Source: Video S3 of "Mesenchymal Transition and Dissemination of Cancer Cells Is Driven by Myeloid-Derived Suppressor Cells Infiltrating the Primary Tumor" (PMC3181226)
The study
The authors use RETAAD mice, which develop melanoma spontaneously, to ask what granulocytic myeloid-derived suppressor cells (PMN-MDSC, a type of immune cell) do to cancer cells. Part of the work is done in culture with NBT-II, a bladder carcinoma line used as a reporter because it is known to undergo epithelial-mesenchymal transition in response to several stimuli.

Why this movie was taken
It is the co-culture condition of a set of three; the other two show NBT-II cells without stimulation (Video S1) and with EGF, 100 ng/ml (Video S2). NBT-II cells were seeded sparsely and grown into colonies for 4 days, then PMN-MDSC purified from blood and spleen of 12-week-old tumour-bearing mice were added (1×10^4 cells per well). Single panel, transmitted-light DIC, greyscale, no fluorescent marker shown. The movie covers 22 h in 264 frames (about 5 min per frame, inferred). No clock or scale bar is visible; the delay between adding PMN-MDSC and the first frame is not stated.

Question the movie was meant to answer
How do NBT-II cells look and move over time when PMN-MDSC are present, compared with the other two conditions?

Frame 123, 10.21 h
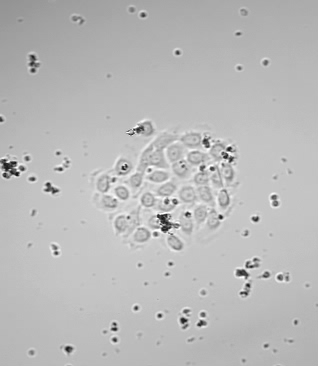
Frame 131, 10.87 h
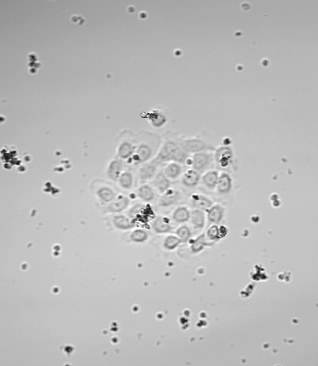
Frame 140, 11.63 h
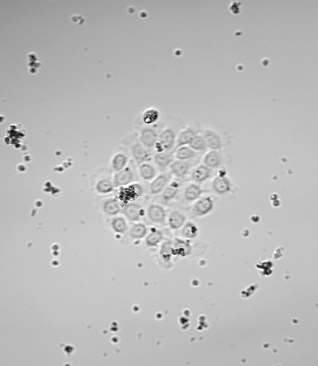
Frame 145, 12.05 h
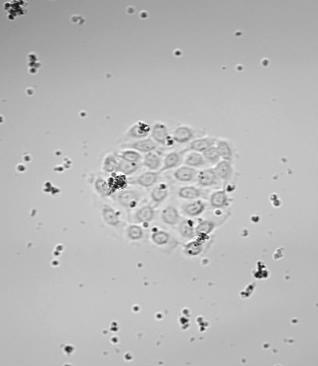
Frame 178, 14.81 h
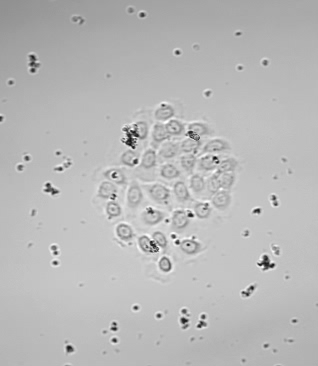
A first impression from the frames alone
A compact epithelial subdomain persists for about 12 h inside a loosened, turning island. Seen: a few very faint, flat cells form a smooth arc at the upper left (10.04 to 10.62 h). A matching group is then carried clockwise over the top (11.29, 12.05 h) to the right side. It stays there from about 13 h to 22 h, with nuclei closer together than elsewhere and visible shared borders. Few or no PMN-MDSC lie on it, and no rounding is evident within it in the sampled frames, although neighbours divide in the second wave. The notes mention faint right-side cells that lag and slip back, but do not treat them as one lasting unit. Inference: the colony may split into a tightly adherent, slow patch and a looser, motile remainder. Local absence of immune contact, local crowding, or a clone with stronger adhesion could each explain it. If this is real, averaging EMT markers over the colony would hide two states. Continuity from 10 to 13 h is inferred from sampled frames.

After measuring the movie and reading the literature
Four pale cancer cells hold together ten hours
In one cancer-cell colony grown with immune cells, the same four pale, tightly packed cells stayed neighbours for about ten hours, longer than most nearby pairs, and were rarely touched by immune cells; why they held together is untested.

What is missing comes first. There is one co-culture movie, no junction marker, and no test of whether immune contact precedes loosening. Automatic tracking did not show the co-culture colony exchanging neighbours clearly more than the unstimulated one, so the contrast below is within one colony.

The first reader guessed that a faint group on the right had been carried from an arc at the upper left. Followed frame by frame, that holds. Three pale cells meet at a bright vertex by about frame 109, form the arc, pass over the top and settle on the right; a fourth closes up by about frame 145. From there to the end, 9.9 h, all four stay together, the same two in the middle. Frames 120-132 are the least certain.

Are they more stable than their surroundings? The quartet stayed intact in 4/4 windows; comparable units survived in 8/18, 1/12, 0/3 and 1/7. With starting distance matched, 16/17 quartet pair-windows but 49/78 others ended under 25 px. Against this, close pairs elsewhere often persist (0.88 under 30 px), another unit changed less in the first window, and the group was chosen because it looked stable. It took shorter steps, yet its two checked cells moved farther net in one window, so 'slow' is only partly right.

The pallor is weak contrast rather than defocus: fine detail is preserved, and one member turned from dark to pale. The two central cells are not sisters of the visible division.

Dark bodies lay near quartet cells in 0-8% of cell-frames against 42-44% elsewhere, though one member reached 33% in one window and 30/92 other cell-windows were also nearly contact-free. Among other cells, pairs ended close in 13/16 cases when both were contact-free and 17/30 when neither was; contact-free pairs changed as little as the quartet's. The quartet thus looks like the end of a graded trend rather than a second state. Contact may loosen cells, loosened cells may collect granulocytes, or tracking may suffer near dark bodies.

'Epithelial' is inferred from resemblance to the tight interior of the unstimulated movie. The paper reports averages and complete loss of desmosomal complexes, not such a group. Mixed clusters near stroma and neighbour-stable jammed epithelia are known. This is a real, tracked instance of a known kind of heterogeneity. Replicate co-cultures with live E-cadherin and labelled granulocytes would test the contact idea.

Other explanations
1. Local crowding or rim geometry alone (about 20%). For: close pairs elsewhere retain 0.88 under 30 px; the patch sits at the rim. Against: distance-matched 16/17 vs 49/78 ending <25 px. Rim position was not matched.
2. Two discrete stable states, epithelial patch and mesenchymal remainder (about 10%). For: persistence and shared appearance. Against: contrast overlaps others, graded contact trend, C became pale and D joined during the movie, no marker.
3. Post hoc selection: some group in any colony would look this stable (about 8%). For: group chosen by appearance, one colony, a unit as steady existed in window 150-174. Against: others failed in later windows (1/12, 0/3, 1/7), though few units could be tracked.
4. Clone with stronger adhesion (about 3%). A and B are not sisters of the visible division; older shared ancestry is untested.
5. Focus difference (about 2%). Fine detail preserved; C went dark to pale.
6. Different cells at 10 h and 13 h (about 2%). Reading is continuous but weak at frames 120-132.

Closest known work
Nearest: PMC6653778 (opened at passages). Carcinoma cells with fibroblasts form clusters of highly epithelial cells (tumour centre) and hybrid E/M cells (near stroma). Same: stromal cells with mixed states in one cluster, epithelial cells farther from stroma. Differs: fibroblasts, xenografts, fixed staining. Left as new here: only the live, cell-by-cell persistence of one four-cell group in PMN-MDSC co-culture, without marker evidence of its state.
PMC7404176 (opened at passages): jammed epithelia stop exchanging neighbours as three-cell junctions mature. Differs: MDCK, fluorescent markers, no EMT inducer.
PMC4892257 (opened at passages): model in which Notch-Jagged signalling stabilises hybrid E/M clusters. Differs: theory.
PMC9943890 (opened at passages): rotation of freely expanding T84 colonies. Differs: no persistent patch in passages read.
PMC3181226 (source, opened at passages): same cells and condition, averages only.
PMC5862898 (abstract only): 4T1 cells with reduced E-cadherin move in loose tethered clusters. PMC10280150 (abstract only): review of partial EMT.
Two NBT-II searches found no NBT-II EMT paper, so the older NBT-II literature is unchecked.

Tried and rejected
Automatic nucleus detection had edge false positives, and S2 tracks ran away (net up to 91 px), so S2 numbers were discarded; S1 and S3 automatic numbers are weak but are reported because they did not favour the reading. Backward tracking from one set of seeds lost many cells by frame 174, so windows were re-seeded by hand. The first contact-class table merged classes through a boolean error and was redone. Absence of division was dropped as evidence. Focus difference and recent sister-clone explanations were rejected. Not run: rim-position matching, and whether contact precedes separation.

